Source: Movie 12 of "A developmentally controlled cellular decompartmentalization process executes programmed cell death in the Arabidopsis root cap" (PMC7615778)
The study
The authors film lateral root cap (LRC) cells of living Arabidopsis thaliana seedlings, which die as part of normal development, and follow fluorescent markers and ion sensors in the wild type and in smb-3, a mutant of the root cap transcription factor SOMBRERO.

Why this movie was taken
It shows smb-3 LRC cells of a 5-day-old seedling, most likely expressing the nuclear pH sensor pSMB::NLS-pH-GFP. The available legend is cut off and its heading says calcium, but the text cites Movie 12 for pH. Left: confocal image, emission on 405 nm excitation in green and on 488 nm in magenta (white where both are strong). Right: false-colour 405/488 ratio, which follows relative nuclear pH; no colour scale is shown. The authors use sudden loss of nuclear signal to time nuclear envelope breakdown. Probably a maximal Z-projection, registered to compensate root growth. Clock is h:min:s, 0 to 1 h 27 min, about 3 min per frame. No scale bar.

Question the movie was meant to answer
Does nuclear pH change in smb-3 root cap cells as they die, and with what timing and course relative to loss of the nuclear signal?

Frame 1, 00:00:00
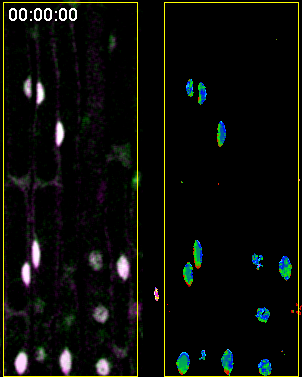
The nuclei here belong to smb-3 lateral root cap cells, the outer sheath over the young root. Each long cell holds a thin layer of cytoplasm and a nucleus around what is normally a large acidic vacuole. In wild-type plants, SOMBRERO, a NAC transcription factor, readies these cells to die on schedule and dismantle their own contents. Without it, cells die late and leave uncleared corpses (PMC11556792). The experiment asks whether their nuclear pH still shifts at death, and whether it does so before or after the envelope fails. Small ions cross nuclear pores, so the sensor probably follows cytosolic pH too, and a leaking vacuole or failing proton pumps could acidify both compartments. In the pHluorin family, from which plant pH-GFP derives, acid lowers the 405/488 ratio (PMC3086926, PMC9960406), so an acidifying nucleus should turn 488-rich, as dying wild-type nuclei do in the companion movie.

For now the cells look alive. The sensor is confined to about a dozen compact nuclei, as expected if envelopes are intact and import works. Nuclei in some files are spindle-shaped, probably pressed against side walls by the vacuole; others are rounder and dimmer, perhaps through weaker promoter activity or depth. Their ratios fall in a similar range, so no nucleus stands out as having lost pH control. Low-ratio rims along one edge probably reflect slight channel misalignment, and without a scale the ratio gives no absolute pH.

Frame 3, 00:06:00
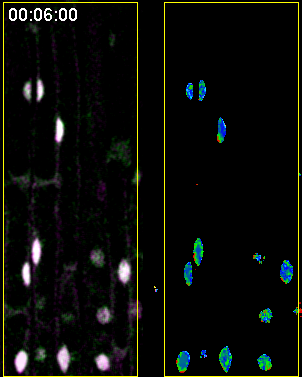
The cells are still alive and holding their nuclear pH steady. Every nucleus keeps its sensor, so no envelope has failed. Ratios flicker by a step or so, and the dimmest round nuclei flicker most because few photons make a ratio noisy, but no nucleus drifts away from the others.

The nuclei do shift a little along their cells. The upper two neighbours slide past each other in opposite directions until they lie level, and the nucleus at the far side of the lower group moves the other way from those near it. Root growth or imperfect registration would carry neighbours together, so some of this is probably active transport, which in Arabidopsis root hairs uses actin and myosin XI-i (PMC3982112) and needs ATP.

The low-ratio rims wax and wane between frames, so fixed channel misalignment is not the whole story; nuclear movement between the two excitations may contribute.

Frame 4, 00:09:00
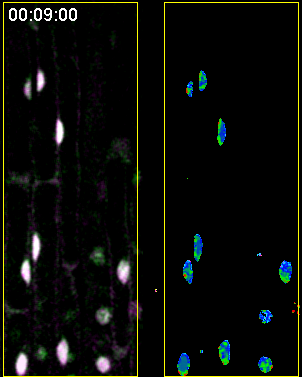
The cells remain alive: every bright nucleus keeps its sensor, so no envelope has failed, and none shows a sustained ratio change. Nuclear movement continues, and one of the upper pair now pulls ahead of its neighbour, which barely moves; two neighbours in the lowest group also part in opposite directions. That supports transport within individual cells over shared tissue drift.

The two dim round nuclei both look richer in 405-excited signal and step toward a higher ratio, the alkaline direction for this sensor. Their signal is weak, so one step is not yet a pH shift.

One bright nucleus now differs in ratio from end to end, but protons should equilibrate across a nucleus within seconds, so slight displacement between the two excitations is likelier than a real pH gradient.

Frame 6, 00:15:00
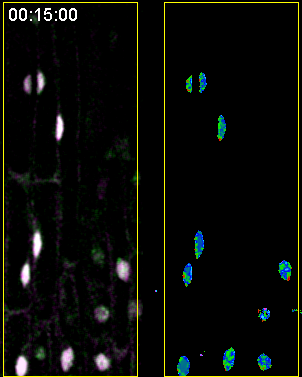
The smb-3 cells are still alive 15 minutes in. Every bright nucleus keeps its sensor behind an intact envelope, and none has moved to a lasting new pH.

The nuclei keep moving within their own cells, and some reverse. The upper pair, which had separated, comes level again, while the two neighbours below them part further and the middle nucleus of the lowest group moves opposite to the one beside it. Reversals between adjacent cells fit motor-driven transport better than tissue drift. If so, these cells still have ATP and a working cytoskeleton, with no sign of collapse.

The ratio changes noted earlier did not last. The dim round nucleus falls back at 12 minutes and is mixed again now, so its step was probably noise. The nuclei that looked split into two ratio zones are now more uniform or patterned differently, which also argues against real pH gradients. In that dim nucleus the sensor leaves a darker centre, probably the nucleolus.

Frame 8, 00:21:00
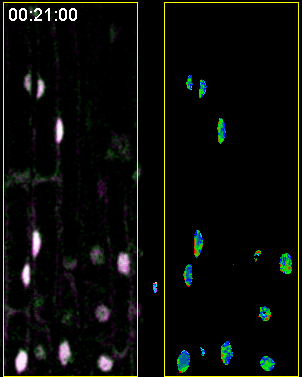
The smb-3 cells pass 21 minutes with no visible death. Every bright nucleus retains the sensor, and small ratio steps, some reversing within three minutes, show no sustained pH shift.

Nuclear transport continues cell by cell. One of the upper pair slides past its almost stationary neighbour, while the bright nucleus at the far side travels the opposite way, so shared drift cannot explain both.

The dim nuclei change most. One beside that far-side nucleus strengthens and goes from mainly 405-excited signal to a balance of both, and a fainter cup-shaped one nearby also becomes clearer. New GFP is unlikely to build up this fast, so these are probably deeper nuclei coming into the imaged volume; their earlier 405 bias may partly have been background. A faint nucleus at the tissue edge fades gradually, also more likely through leaving the imaged region than by envelope rupture, though its weak signal leaves that open.

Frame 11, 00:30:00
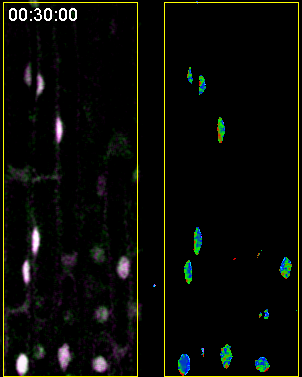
The smb-3 cells reach 30 minutes still alive, with every bright nucleus keeping its sensor in a compact, sharp-edged body, but the lone nucleus above the upper cross-wall begins to leave the common pH range. Its ratio falls below its earlier flicker at 24 minutes and stays there through 30, with no return toward the start. Its 405-excited signal drops while its 488-excited signal stays bright, so simple dimming does not explain it. For this sensor that is the acid direction. The change is small, but the nuclei in the lower files do not share it to the same extent, so this cell's cytosol may be starting to acidify while its envelope holds.

The dim round nucleus between the far-side nucleus and the lowest group loses most of its ratio signal, but its sensor still fills a round nucleus. Its emission has probably fallen below the cutoff for calculating a ratio, so this gives no sign of envelope breakdown. The edge nucleus remains faint but visible.

Nuclear movement continues, slowly: the upper pair now travels the same way, farther than the nearby wall, while the far-side nucleus has gone the opposite way. The two nuclei below the upper cross-wall shift by about as much as the wall does, so their movement here is mostly tissue drift.

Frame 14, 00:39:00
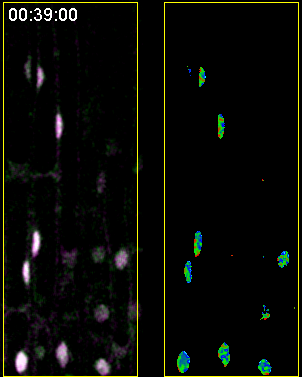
Two smb-3 cells now stand apart. The lone nucleus above the upper cross-wall stays at its lowered 405/488 ratio for all three new frames while keeping its spindle outline and sensor, so what began as a small step now looks sustained. For this sensor a lasting fall means acidification, and it is happening behind an envelope that still holds.

The outer nucleus of the upper pair fades over three successive frames while its neighbour keeps its sensor. Its 488-excited emission falls more than its 405-excited emission, and its ratio map shrinks to a few pixels at the 405-rich end. Read as pH that would be alkalinization, the opposite of what a dying root cap cell shows in the wild type. So few dim pixels make noise or a change of depth likelier. It keeps its spindle outline without visible spill into the cytoplasm, so the envelope has not clearly failed.

The nuclei in the lower files show no comparable ratio shift. The inner upper nucleus and the far-side one move the same way, farther than the cross-walls, while the upper nucleus of the pair between the cross-walls shifts slightly the other way, so some transport is still local.

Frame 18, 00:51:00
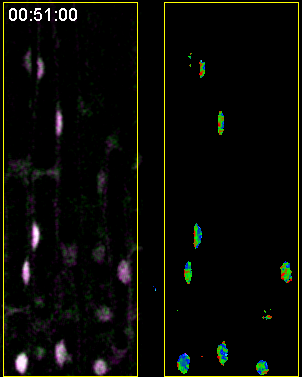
The smb-3 cells still hold their nuclear sensor at 51 minutes, but the lone nucleus above the upper cross-wall drifts further toward 488-rich ratios and now visibly dims. Its low ratio began while its 488-excited signal was still strong, so this fits a slow acidification with the envelope intact rather than weak-signal noise. In the wild-type companion movie a dying nucleus makes such a shift and loses its signal within minutes; this cell has been shifting for about half an hour.

The outer upper nucleus stays dim but keeps a spindle outline. Its few ratio pixels go from 405-rich at 42 minutes to 488-rich from 45 minutes, as its signal briefly recovers. That is the acid direction and could report an early change before death, but the pixels are few and dim.

The far-side nucleus becomes more 488-rich over the last two frames, a possible slight acidification, but two frames barely exceed the flicker, and the nucleus is also moving. In the lower files the bright nuclei show at most a weak drift the same way, so part of it may be shared.

The far-side nucleus travels steadily opposite to the upper pair, and the upper nucleus between the cross-walls leaves its nearly stationary neighbour. Some of the upper pair's shift may be tissue elongation, but the opposed movements still suggest active transport in living cells.

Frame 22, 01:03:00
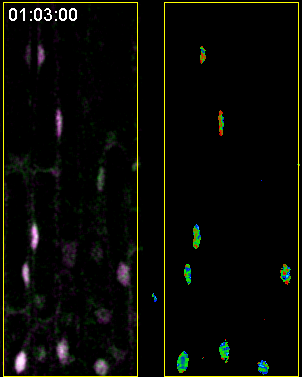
The lone nucleus above the upper cross-wall is now the most 488-rich bright nucleus in the field for most of this interval, so its cell is probably acidifying further while the envelope still holds the sensor in a spindle. Its ratio has been falling for some 40 minutes, and its 488-excited signal is now well below its start. Acid leaking from the vacuole or failing proton pumps would both push it this way; the movie cannot tell which. The inner upper nucleus shifts the same way over the last two frames, and bright nuclei elsewhere drift more weakly, so a cause shared by the whole tissue or by the imaging is also at work.

The outer upper nucleus drops below the ratio cutoff but remains visible as a spindle without spill. In smb-3 the nuclear sensor dissipates gradually at death, so slow fading alone neither proves nor excludes a failing envelope; its fade over more than half an hour could also be depth. The far-side nucleus's earlier 488 enrichment did not last: it turned 405-rich at 57–60 minutes and is mixed again now.

Nuclear transport continues. The inner upper nucleus catches up with its neighbour, while the two nuclei between the cross-walls approach each other, then part within three minutes, so these cells probably still have ATP and working motors.

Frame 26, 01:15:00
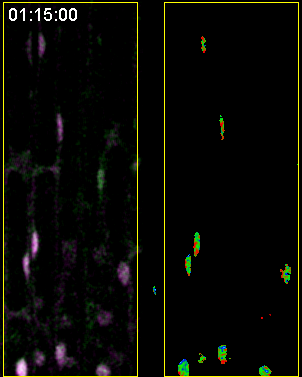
The cell above the upper cross-wall reaches its most acid reading: its lone nucleus is almost wholly 488-rich at 66 minutes, turns mixed at 69, then stays low at 72–75 as it dims and narrows. The sensor is still held in a compact spindle, so acidification is running ahead of any envelope failure in this cell. No bright nucleus loses its sensor suddenly, though in smb-3 a gradual loss is what breakdown should look like. The inner upper nucleus is nearly as 488-rich by 72–75 minutes, and the pair between the cross-walls moves weakly the same way after 69, so part of the shift may be shared.

A faint spindle-shaped nucleus in another file, at about the level of that cross-wall, changes in the opposite sense. Its 405-excited signal has grown over the past half hour and now clearly exceeds its nearly steady 488-excited signal. That is not acidification for this sensor; blue-excited autofluorescence in a failing or dead cell is a likelier guess than alkalinization.

Nuclear transport is clearest in the pair between the cross-walls: the nuclei move toward each other until nearly end to end, far more than the walls shift. The upper pair and the lone nucleus also part in opposite directions, while the far-side nucleus is almost still. Cells still moving nuclei this way probably retain ATP and actin function.

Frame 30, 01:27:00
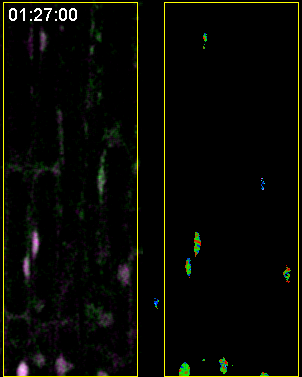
The cell above the upper cross-wall gives the movie's best candidate for death, and a low-ratio, probably acid, phase precedes it. Its nucleus is still a compact 488-rich spindle at 78 minutes and dimmer at 81. Between 81 and 84 minutes its 488-excited signal falls by about half, and the spindle becomes a faint streak about twice as long, still there at 87 and reaching toward the cross-wall. The loss and elongation fit envelope failure releasing the sensor into the thin peripheral cytoplasm; depth change alone explains them less well, though two final frames cannot prove death. The ratio stays low until the signal drops below the cutoff at 84. The streak's larger 405 share at 87 is about as weak as the wall beside it, so it is probably background rather than recovery of pH.

In another file, the faint spindle-shaped nucleus stays 405-rich, passes the ratio cutoff most clearly from 81 minutes, and lengthens slightly. Its 488-excited signal does not fall, so added autofluorescence explains it better than alkalinization, and 405-rich specks now appearing farther up that side of the root could be similar material.

The pair between the cross-walls keeps its sensor. The inner upper and far-side nuclei lose ratio area but remain discrete, without convincing breakdown.

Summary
The sensor normally stays in nuclei because import returns it and the envelope holds it; pH in the surrounding cytosol should influence its ratio. In the pHluorin family, acid lowers the 405/488 ratio (PMC3086926), so 488-rich means more acid. In these smb-3 lateral root cap cells, which lack the SOMBRERO program that times death, most nuclei stay compact and keep their sensor for the full 87 minutes. Neighbouring nuclei move in opposite directions and reverse, which suggests working actin transport in living cells.

All the bright nuclei drift toward 488-rich ratios, most in the upper group and least in the lowest. The lone nucleus above the upper cross-wall leaves the common range first, from about 24 minutes, falls furthest, with its lowest readings at 66–72 minutes, and is a faint streak by 84–87 minutes, making its cell the best candidate for death. In another file, a faint spindle-shaped nucleus changes from slightly 488-rich at 30 minutes to 405-rich from about 63, because its 405-excited signal grows about fourfold while its 488-excited signal rises only modestly. That is opposite to acidification and may be autofluorescence.

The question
The movie gives a partial answer, from one good candidate. Its nuclear ratio falls slowly in the acid direction for 40 minutes or more while the envelope still holds the sensor, and the nuclear signal then drops by about half between 81 and 84 minutes. Acidification therefore probably starts about an hour before loss of the nuclear signal. In the wild-type companion movie, dying nuclei also turn 488-rich before losing their signal, but the shift and the loss are complete within roughly 6–9 minutes. The order looks preserved in smb-3, with the acid shift drawn out. Surviving nuclei drift the same way more weakly, so part of the fall may be shared. Without calibration or an independent death marker, the size of the acidification and the moment of death remain open.

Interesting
1. The acid-direction shift in the lone nucleus takes tens of minutes rather than minutes. Without SOMBRERO, the cell may leak acid or lose proton pumping slowly instead of through one abrupt trigger. I am fairly confident of the slow course, less of its cause. Test with a tonoplast marker and propidium iodide in the same cell, and by clamping cytosolic pH in smb-3.

2. Several surviving nuclei drift toward 488-rich ratios as they dim. Surviving wild-type nuclei in the companion movie dim without this drift, so dimming alone is a poor explanation, and many mutant cells, especially in the upper group, may be acidifying gradually. Laser settings could differ between the movies. I am sure of the drift, not its cause. Test by varying the laser dose, imaging a pH-insensitive nuclear control and calibrating in buffers.

3. Nuclei keep moving independently, most clearly in the pair between the cross-walls, which closes nearly end to end around 75 minutes. Mutant cells may keep motor activity until late, so stopping could mark commitment to death. The movement is clear; its mechanism is a guess. Test with latrunculin B, myosin XI-i mutants and an ATP sensor, comparing wild type with smb-3.

